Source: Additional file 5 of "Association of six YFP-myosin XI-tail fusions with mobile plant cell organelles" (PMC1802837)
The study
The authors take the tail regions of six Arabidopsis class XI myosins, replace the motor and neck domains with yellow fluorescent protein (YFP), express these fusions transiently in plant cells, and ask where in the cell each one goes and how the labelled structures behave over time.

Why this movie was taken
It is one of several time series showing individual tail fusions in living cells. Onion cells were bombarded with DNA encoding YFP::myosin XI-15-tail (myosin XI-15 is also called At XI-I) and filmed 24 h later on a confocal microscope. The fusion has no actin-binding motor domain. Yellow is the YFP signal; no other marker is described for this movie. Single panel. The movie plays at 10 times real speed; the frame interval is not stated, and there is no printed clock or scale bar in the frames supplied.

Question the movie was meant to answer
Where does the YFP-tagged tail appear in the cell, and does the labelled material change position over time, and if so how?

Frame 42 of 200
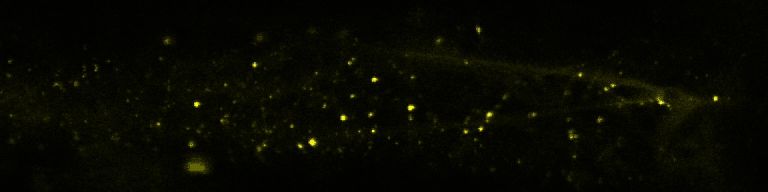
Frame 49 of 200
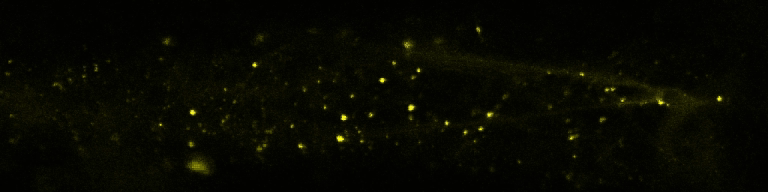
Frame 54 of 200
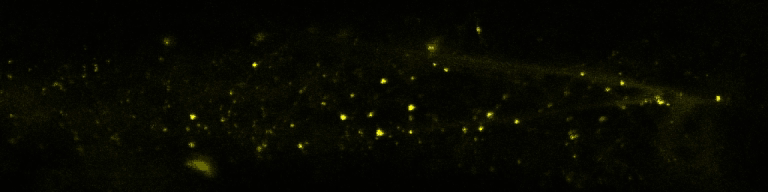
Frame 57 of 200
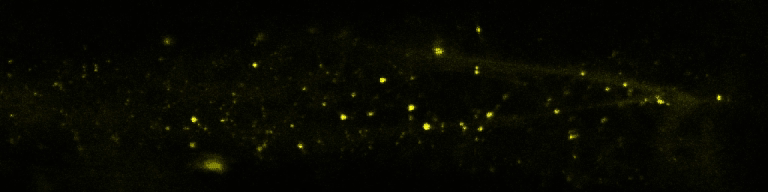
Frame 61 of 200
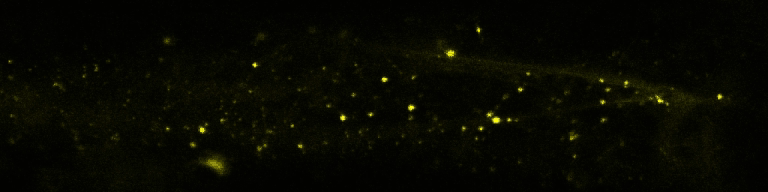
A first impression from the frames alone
A fixed on-ramp: successive bodies creep, then speed up in the same short stretch. The big body creeps until about frame 50 and becomes fast only in this stretch. A smaller punctum creeps there through about frame 103, then runs. Another rests nearby until about 109 and then goes fast. Two late runners (about 158-187 and 172-194) also gain speed here, though less evenly. The notes read such starts as each body engaging myosin by itself. A shared acceleration site points instead to a property of the place, such as entry onto a thicker actin bundle or a faster streaming lane. Start times remain individual, so timing may be set by the body and speed by the location.

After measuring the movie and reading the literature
Organelles speed up where a strand begins
In one onion cell, seven of eleven tracked organelles on one route left slow motion for good within the same short stretch, where diffuse cytoplasm narrows into a strand, but four did not, and bodies first sped up at widely different places.

The causal tests, actin labelling and an inert tracer, cannot be run on this movie. A test for a shared slow-down at the proposed site fell short of significance (p = 0.058). What remains is a location-linked change in speed in one cell.

Organelles carrying the motorless XI-15 tail travel rightwards along a lower route. The first reader proposed a fixed on-ramp where successive bodies creep and then accelerate. In eleven tracked bodies, median speed rises from 2-5 px/frame at x 300-325 to 9-12 beyond x 365. A count without tracks and unedited automatic tracks show the same step. Seven of eleven bodies leave slow motion for good at x 340-362. Place predicts a held-out body's speed better than time since departure (R2 about 0.39 against 0.21-0.31) and better than randomly shifted tracks (p = 0.007).

The strict on-ramp fails. First speed-ups are spread over x 280-357. The body that rests until frame 109 starts at x 301 and is fast before the stretch. Two others cross it fast and a fourth only speeds up gradually. One late runner arrives fast, drops to 3 px/frame near x 359, and recovers. Five of eleven show such a slow-down; six do not.

The background offers a reason. A broad band about 22 px wide narrows to a ridge about 10 px wide between x 350 and 370, most simply the mouth of a cytoplasmic strand. Parked spots beside it do not shift as runners pass, which argues against bulk flow but does not exclude a lane at another depth. The match is not complete: the strand continues at x 600-630, where speeds fall again to 5-7 px/frame, and the band is wider at x 450-480 without slower runs. An actin bundle and myosin are inference.

Other movies cannot test this site. A generic test of location-linked speed was marginal in onion peroxisomes, positive on few steps in one Arabidopsis movie and null in another.

The source passages read, and Figures 3, 4, 6, 8 and 10, give stills and averages, not speed by position. The nearest opened paper, PMC2504477, already links fast organelles to transvacuolar actin as opposed to fine cortical actin. Stop-and-go motion and local pausing are also known (PMC3402901). What is left as new is a single-cell map of where successive bodies change speed: a modest example of a known behaviour, in which location biases speed and departure timing stays individual.

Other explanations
1) Each body engages by itself, place irrelevant (~12%). For: scattered first speed-ups and times, G's sudden start. Against: position shift-null p = 0.007; departure time predicts worse.
2) Bodies pause at fixed objects near x 345-362 and are released at random, with no faster track beyond (~12%). For: stalls of F, C, B, J, K; similar stops near x 540 and 604. Against: moving speed itself is higher beyond; dips not significant, p = 0.058.
3) Bulk-flow lane (~10%). For: small companion spots travel with larger bodies. Against: static near neighbours, though they may lie at another depth; no tracer.
4) Depth or projection (~6%). No z data; F really stalls about 10 frames in focus.
5) Selection or tracking artefact: unlikely, since raw strips agree for F, J, K, C, G and unedited tracks show the step.

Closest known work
Nearest: PMC2504477 (opened in passages). Same: fast organelles run along transvacuolar strand actin, contrasted with fine cortical actin; onion cells are included. Differs: it does not follow successive bodies through one entrance. Left as new here: only the single-cell, body-by-body mapping of the speed step. PMC3402901 (opened in passages): review of stop-and-go Golgi motion and of organelles pausing at microtubules; no strand entrance. PMC13680970 (opened in passages): separates runs from pauses and tests indirect or flow effects; no shared site seen. PMC3426786 (opened in passages): actin bundles as long-distance tracks. PMC4591342 (listing only, a check, not opened): organelle and flow-tracer velocities, relevant to the flow rival.

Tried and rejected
Drift, repeated frames and saturation: rejected. Parked-spot contamination: rejected for the five bodies checked. One shared start point: rejected, first speed-ups span x 280-357. Alignment by time since departure: fits worse than position. Shared slow-down as a proven gate: not established, p = 0.058. Absolute speeds not computed: no scale or frame interval. Literature search limited to open titles and abstracts.

